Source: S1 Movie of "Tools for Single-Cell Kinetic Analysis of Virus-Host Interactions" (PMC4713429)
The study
The authors build a microwell device, image-analysis software and a two-colour reporter system to follow vesicular stomatitis virus (VSV) infection and the host cell's innate immune response in single cells over time.

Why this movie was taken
It is part of the baseline microscopy in ordinary culture wells, without microwells. The cells are PC3-IFIT2, a human prostate cancer line, infected with VSV-M51R, a strain with a point mutation in the matrix protein (the protein VSV uses to block export of host transcripts). Blue is Hoechst 33342, a live nuclear stain. Red is DsRed-Express DR, encoded in the viral genome, reporting viral protein production. Green is Zs-Green driven by the IFIT2 promoter, reporting host innate immune activation. Single merged panel, 10X objective. The printed clock gives hours post infection (hpi), from 3.50 to 20.08; the methods state one image every 10 min, but the clock and frame count may suggest a shorter interval. No scale bar.

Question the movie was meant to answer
How do the viral reporter, the host reporter and the appearance of the cells behave over time in this infected population, and how much do cells differ?

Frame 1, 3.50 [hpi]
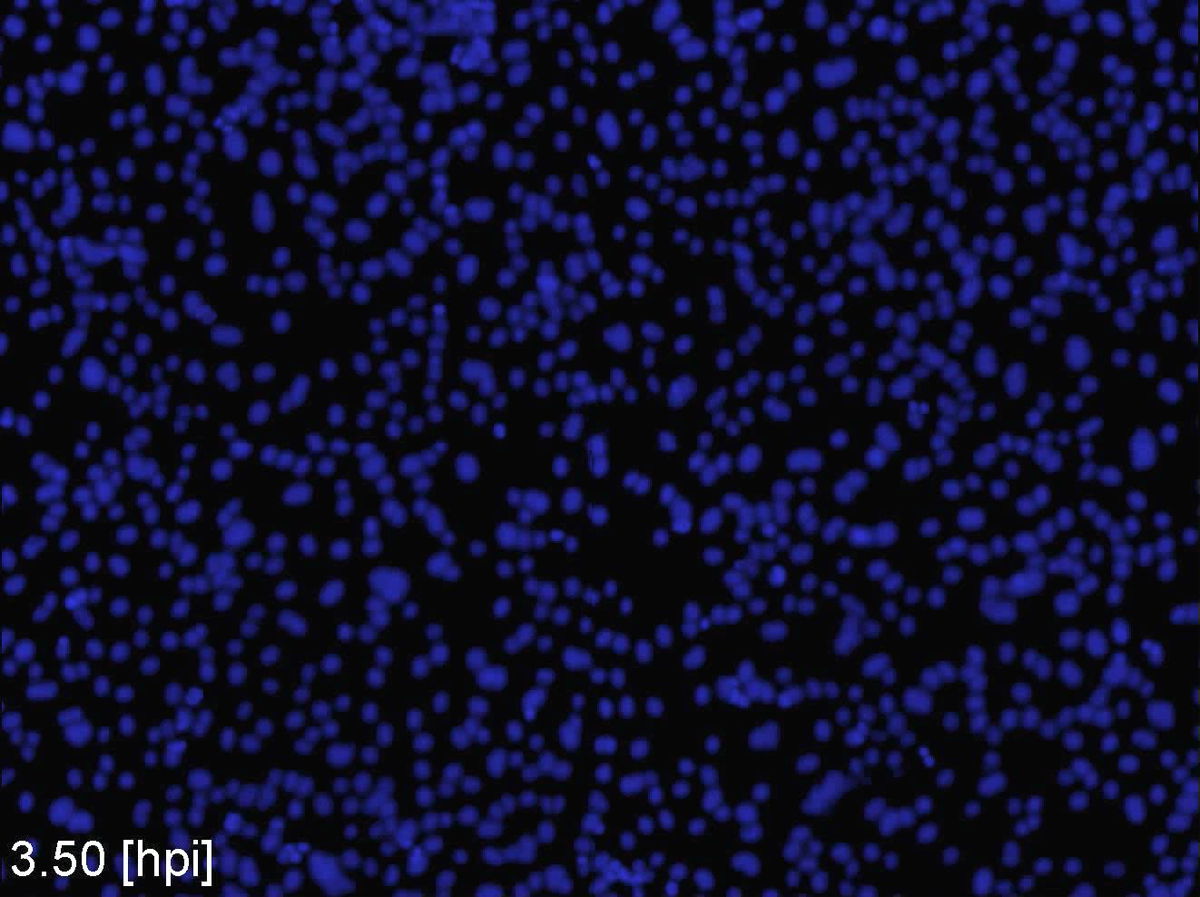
The system is a sheet of PC3 prostate cancer cells carrying a race between a virus and the host's alarm. VSV replicates its RNA in the cytoplasm, and its polymerase transcribes the viral genes, including DsRed, so DsRed reports viral protein production. Host sensors such as RIG-I are known to detect viral RNA and, through IRF3 and then secreted interferon, to switch on the IFIT2 promoter, which here drives ZsGreen. Wild-type matrix protein suppresses this response by blocking mRNA export from the nucleus. The M51R mutant largely loses that block, so both reporters could rise, and the movie asks when, in which cells, and whether in the same ones.

At 3.5 hpi neither reporter is detectable, and only Hoechst-stained nuclei show. This does not mean infection has not begun: entry and early transcription are probably under way, but each fluorescent protein must be made, mature and accumulate before it can be seen. The population looks largely intact, with smooth, round to oval nuclei in a crowded but gapped layer. Nuclei already differ severalfold in area, the largest probably polyploid, as is common in PC3, though some are touching neighbours. A few small, bright nuclei may be mitotic or dying; Hoechst alone cannot tell.

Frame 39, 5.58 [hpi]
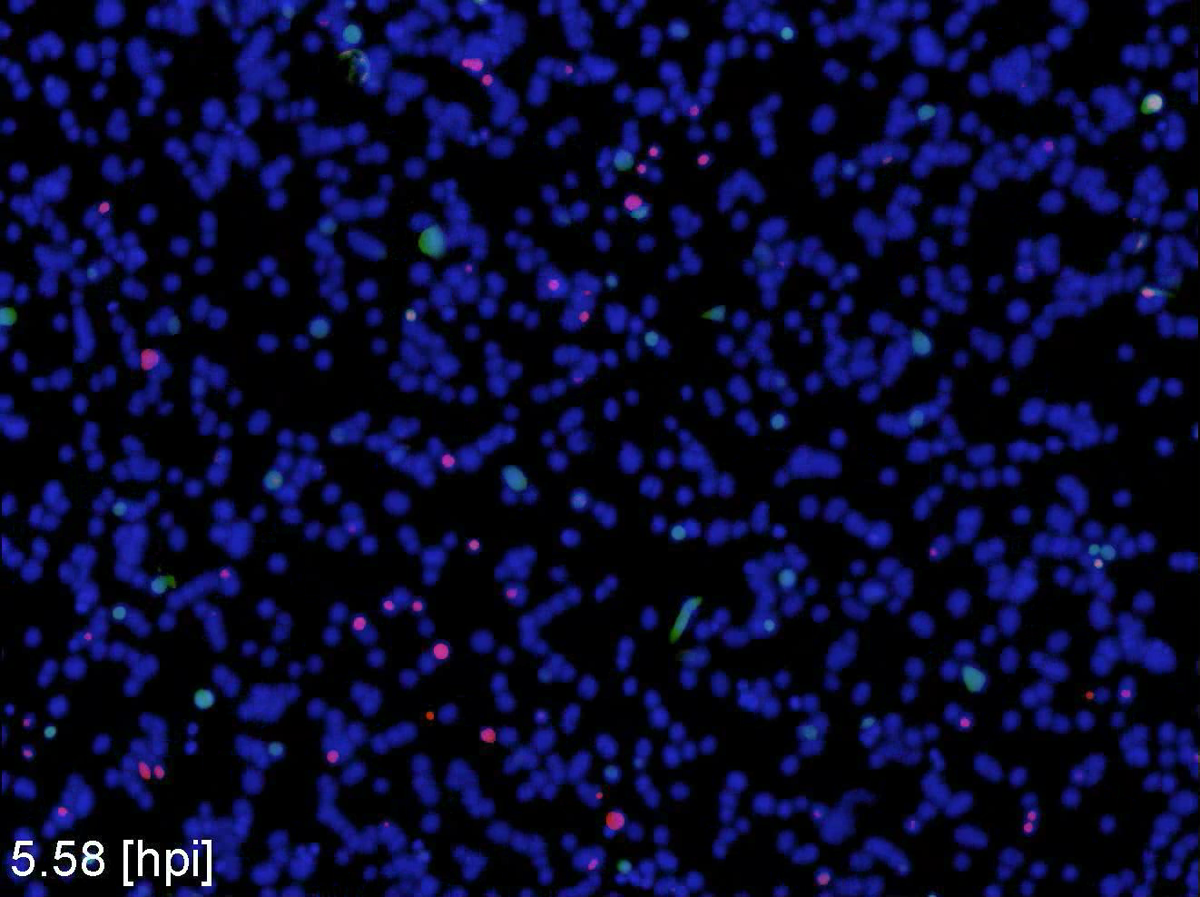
Both arms of the race have now become visible, mostly in different cells. The first host switches on the IFIT2 promoter by about 4.4 hpi, and by 5.58 about 45 of roughly 1,000 nuclei lie in ZsGreen-only cells. DsRed first shows in a single cell near 4.9 hpi and marks about 50 by 5.58, a faster rise. This order does not prove that the response precedes viral expression, because sensing needs little viral RNA, while DsRed must mature and is destabilised. Uninfected cultures in this study hold about 1% ZsGreen-positive cells throughout, so a few of these could be basal, but the rise from one to 45 in about 75 minutes points to induction.

Most DsRed cells lack visible ZsGreen; probably the virus outran the alarm there. Their DsRed spots cover about half the area of a nucleus, so the signal is probably still too weak to show thin cytoplasm, and their compactness is not evidence of rounding. ZsGreen cells, some broad or elongated, may hold slow or defective virus, and their scatter argues for activation cell by cell. Only a handful of cells show both signals.

Nuclei across the layer, including reporter-negative ones, have drawn into clumps and chains and move less between images. Cell retraction from still-undetected infection could explain this, although no uninfected layer was filmed for comparison.

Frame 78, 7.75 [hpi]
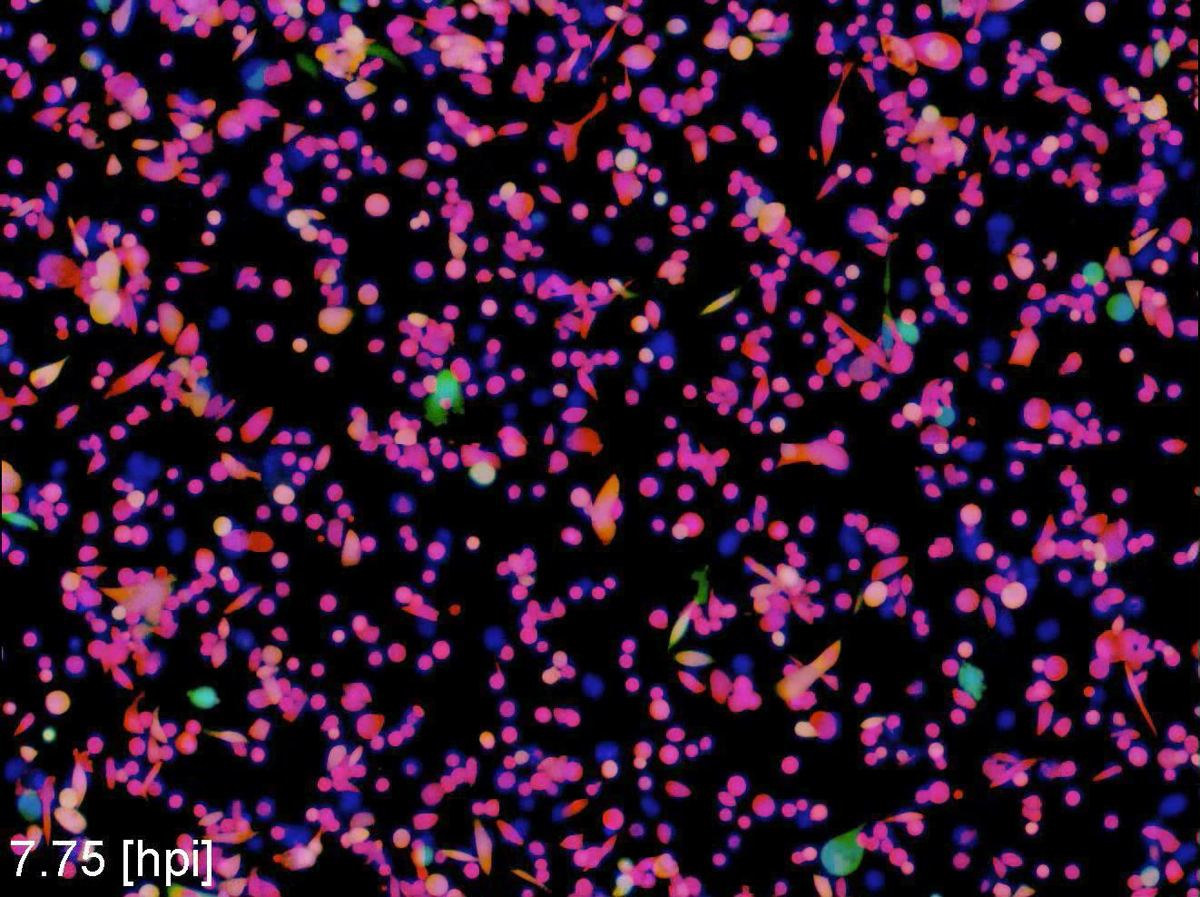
Viral gene expression has swept through the layer: DsRed marks about 5% of nuclei at 5.6 hpi, 43% at 6.3, 80% at 6.9 and 92% now, slowing as few negative cells remain. New DsRed cells arise no closer to existing ones than chance would place them, so the reporter does not spread outward from early cells. Most cells were probably infected by the inoculum and differ mainly in how fast the virus amplified. The Hoechst-only minority may be uninfected, slow or resistant.

Most of the early ZsGreen-only cells have since gained DsRed, typically near 6.3 hpi and some within about 20 minutes, so the early separation of the reporters was partly timing. "Slow virus" now fits these hosts better than "defective"; activating IFIT2 did not stop viral expression in them. They are the minority, however: most DsRed cells still show little ZsGreen. About 1% of nuclei remain in ZsGreen-only cells. Among these is the first to light up, which has crawled many cell diameters through a layer that is otherwise slowing.

Most DsRed spots are compact discs that are still widening while the nuclei beneath keep their size, so DsRed is probably filling cells into view rather than showing them round up. Some cells are plainly spindle-shaped. A few double-positive cells have blebbed, and one then lost both signals, probably through membrane rupture.

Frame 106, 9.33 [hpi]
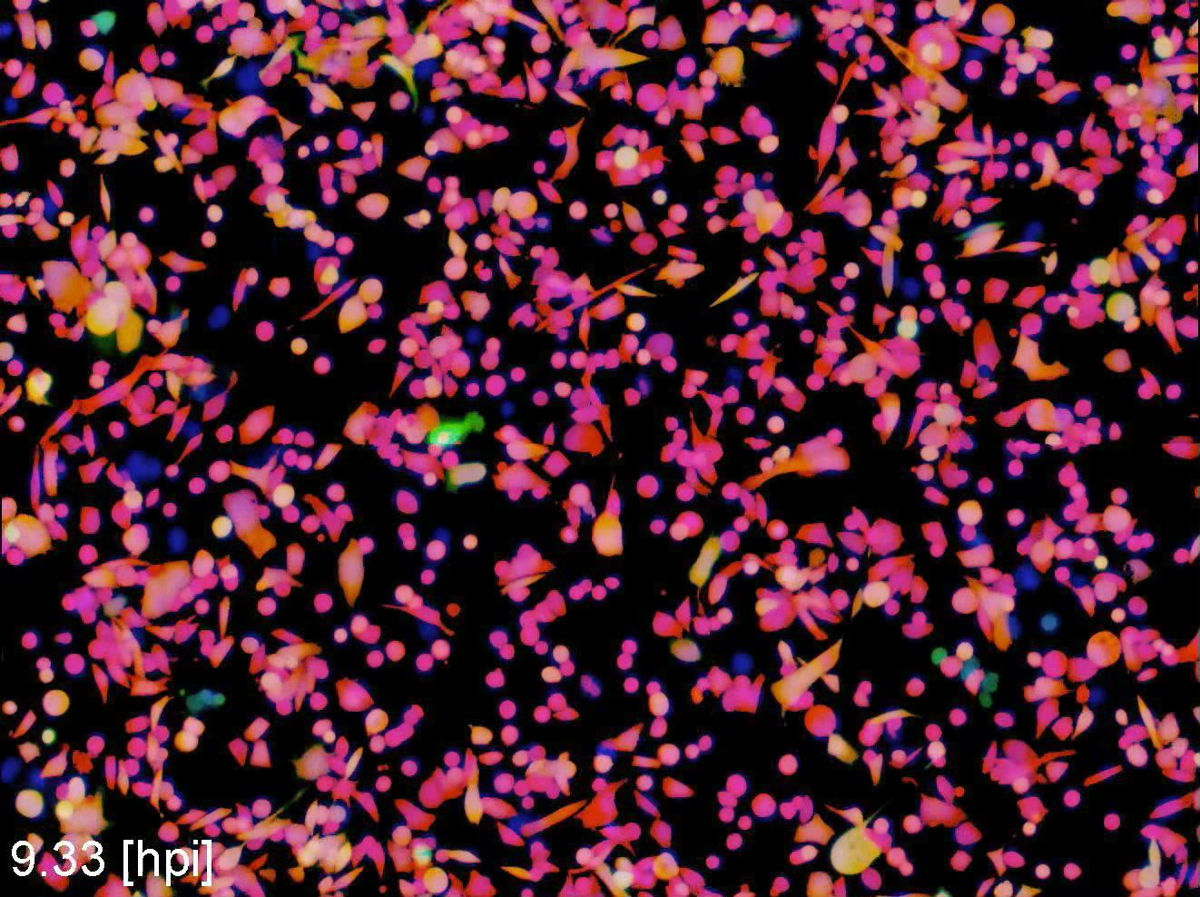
In many cells the host alarm is now emerging behind the virus rather than ahead of it. Among cells followed singly, only about one in twenty showed clear ZsGreen first. In most, DsRed came first, and clear ZsGreen follows about 2.4 hours later in the typical responder, so many are reaching it in this interval. This order fits a sensor that responds to replicating viral RNA, as other work reports for RIG-I (PMC8119886), although the two reporters may differ in detection limit.

The virus is also reaching most of the cells that lagged, and the Hoechst-only minority shrinks to about 3% of nuclei. DsRed accumulating in thin cytoplasm exposes broad, angular or spindle-shaped outlines, so many expressers are still attached and spread, while others persist as round bodies.

The alarm still fails to stop viral expression in most early responders: a large ZsGreen cell gains DsRed by about 8.1 hpi, and in a clump a faint ZsGreen cell appears near 8.5 and carries DsRed by 8.8. Slow infection or delayed superinfection by progeny virus would both fit. The brightest ZsGreen cell, which was the first to light up near 4.4 hpi, keeps changing shape with little obvious DsRed of its own.

Two other ZsGreen cells break into small lobes without clear DsRed, probably apoptosis, suggesting that death need not await strong viral reporter expression.

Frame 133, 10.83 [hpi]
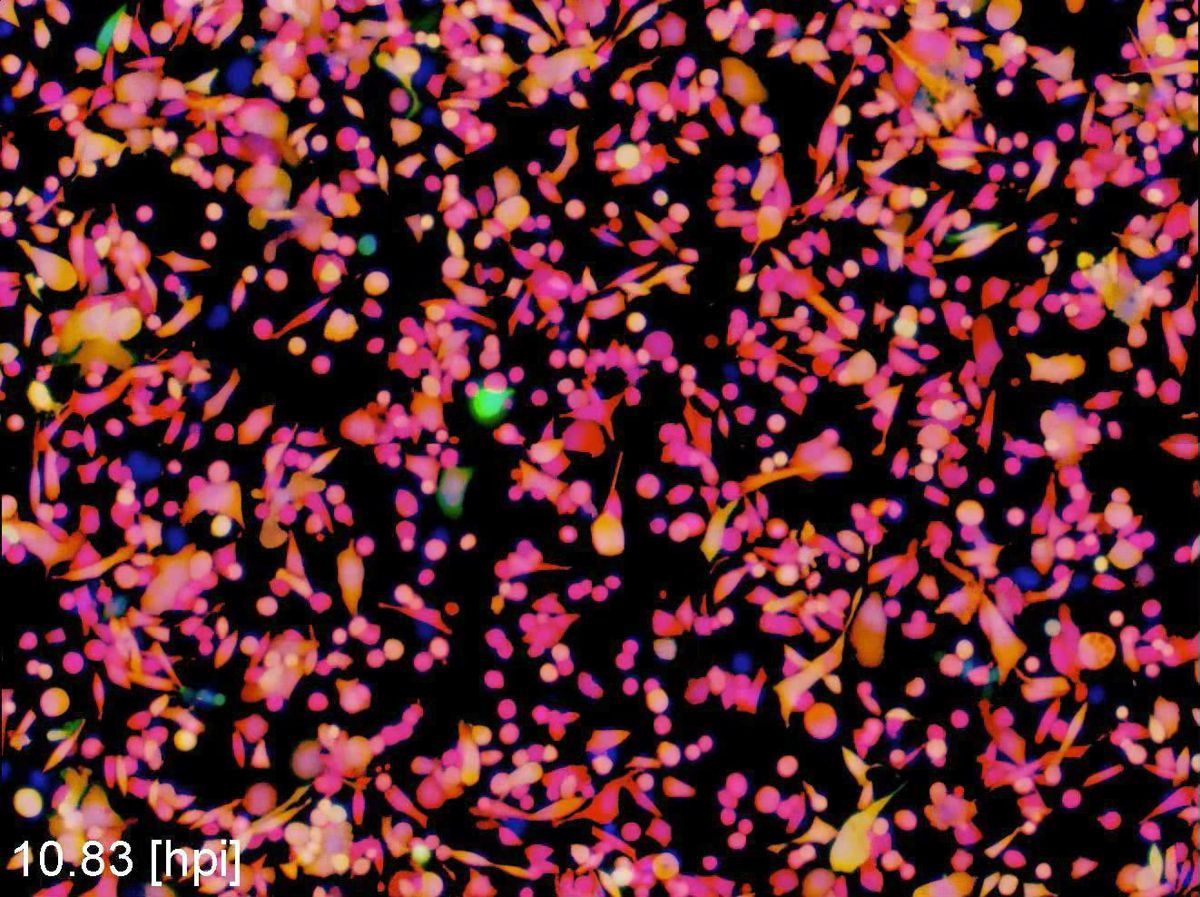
The infection has shifted from recruiting cells to maturing within those already expressing virus. About 2% of nuclei remain Hoechst-only, and ZsGreen is still rising in DsRed-positive cells, having almost doubled relative to its level at 7.75 hpi. Host reporter output is accumulating alongside viral protein, as M51R's weak export block would allow. Hoechst in these nuclei has not faded, and in this study's wild-type VSV plots almost all cells with comparably strong DsRed stay ZsGreen-negative, so dye fading or DsRed spillover cannot account for the rise.

Some ZsGreen cells still gain DsRed. Beneath one double-positive clump, a ZsGreen-rich region gains DsRed between about 10.0 and 10.6 hpi. A small ZsGreen cell also becomes visible near 10.3, so activation itself is still staggered. The brightest ZsGreen cell gradually contracts from elongated to round yet stays bright without obvious DsRed, so rounding need not follow strong viral reporter expression; detachment, early death or mitosis are possible. Just below it, a responder that gained DsRed near 7 hpi has re-spread and is turning relatively richer in ZsGreen, so viral output may be falling in that cell.

Outcomes diverge among double-positive cells: one contracts and blebs from about 10 hpi, probably dying, while a large one lengthens and extends a process, so its cytoskeleton still works. Many small round cells barely change, suggesting that rounding long precedes lysis.

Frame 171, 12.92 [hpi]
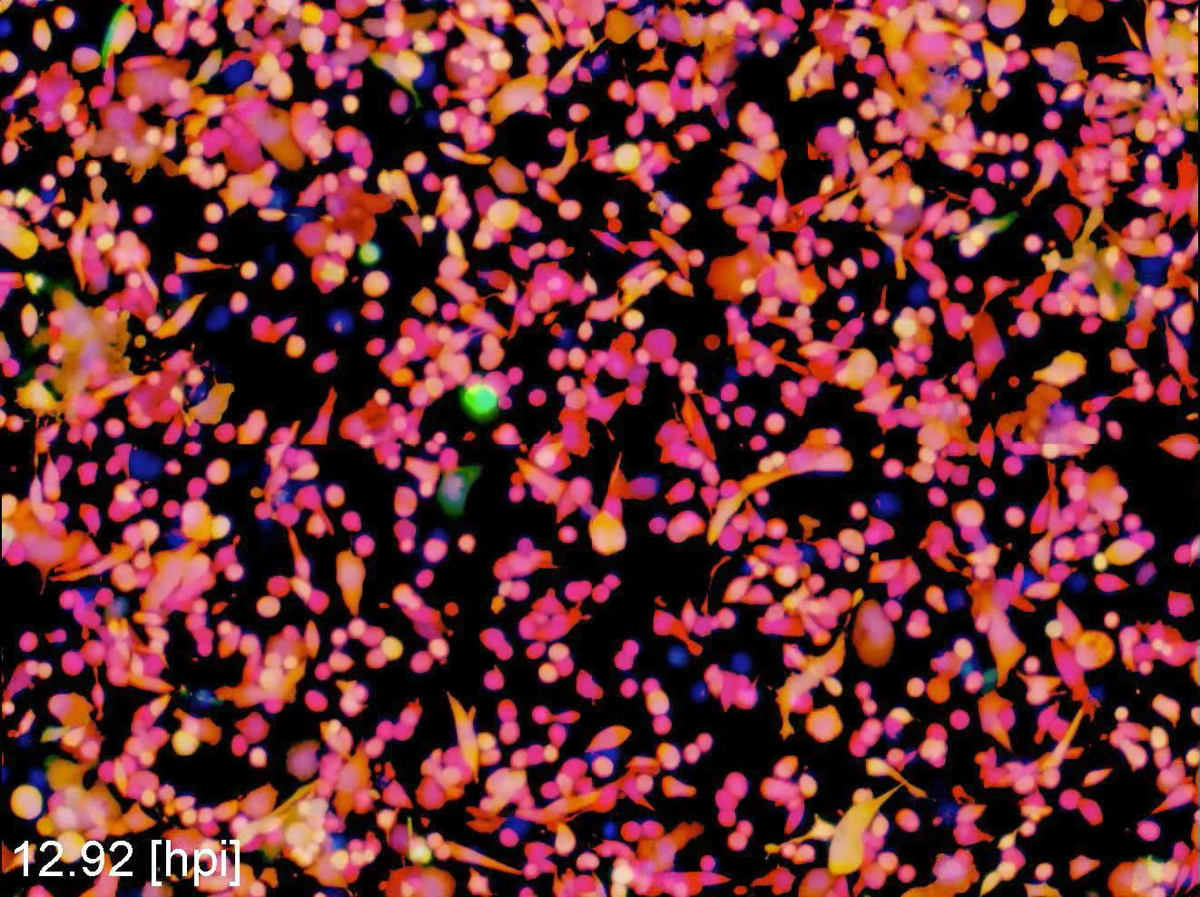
Some cells are now losing their contents, although more than 97% of nuclei still carry DsRed and viral expression is still edging up. The isolated double-positive cell that had contracted and blebbed swells between about 10.8 and 11.5 hpi into a smooth balloon and dims. By 11.8 only a Hoechst-stained nucleus with a few specks remains there. Blebbing, swelling and then abrupt loss of both cytosolic reporters fit apoptosis followed by secondary necrosis, though primary lysis is not excluded. A nearby double-positive clump develops a lobed margin, then spreads and dims by 12.2, probably large blebs filling as the cortex fails.

Hoechst-only nuclei now appear where reporter-positive cells stood, so that class can no longer be read simply as uninfected or resistant.

Several spindle cells have shortened or rounded, while many small round cells persist. The brightest ZsGreen cell stays round and undivided for about two hours, making normal mitosis less likely. The small ZsGreen cell that appeared near 10.3 hpi brightens alone until about 11.5, then gains clear DsRed by about 12.1, so viral expression follows even a late response within two hours. In the re-spread responder below the brightest cell, DsRed falls by about 30% and ZsGreen by only about 10%. Because DsRed is destabilised, viral protein synthesis has probably slowed there, from host control or a failing cell.

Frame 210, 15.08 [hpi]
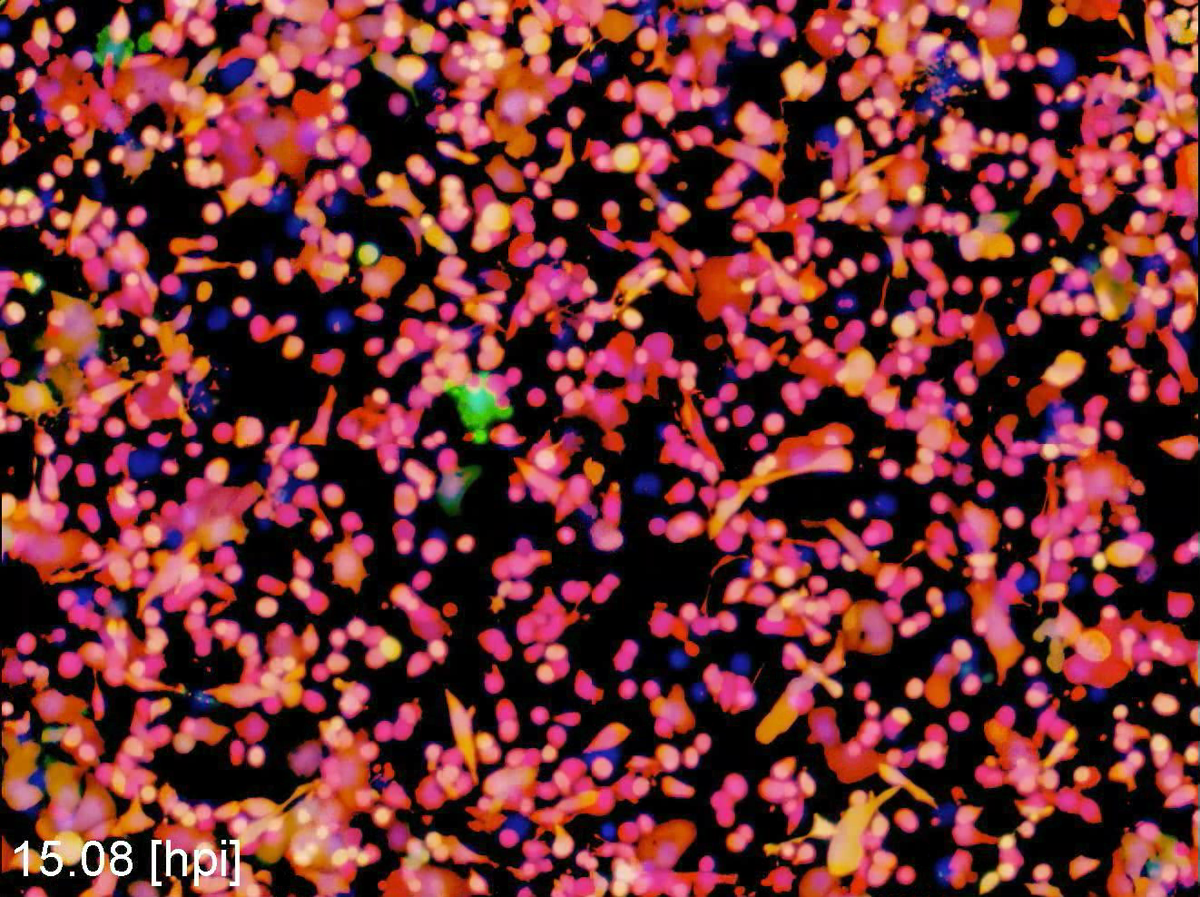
Death is claiming more cells, slowly, and strong host responders are not spared: Hoechst-only nuclei rise from about 2% to 3%. The brightest ZsGreen cell stays round until about 14.3 hpi, then throws out lobes by 14.7 that persist at 15.1. This fits apoptotic-type blebbing and effectively excludes normal mitosis; its retained ZsGreen suggests a largely intact membrane. It has carried ZsGreen since about 4.4 hpi without obvious DsRed. Another elongated ZsGreen-rich cell contracts by 14.0 and is lobed by 14.8. Viral toxicity below DsRed detection or host-driven death could explain both.

Rupture can be fast after hours of stability. Near the centre, a double-positive cell with a long process rounds, balloons into broad lobes by 14.7 and has largely lost its signal by 15.1. Another pushes out a bulge from about 14 hpi that grows into a long, smooth club, and a DsRed cell beside a long curved one has spread into broad lobes; both still hold their contents. At sites of reporter loss, some Hoechst signal is now scattered specks, suggesting nuclear fragmentation and therefore apoptosis followed by secondary necrosis.

The small round cell that was a late responder is now fully double-positive and stays intact, so gaining DsRed does not bring prompt rupture. Many small round cells and some spindles remain almost unchanged.

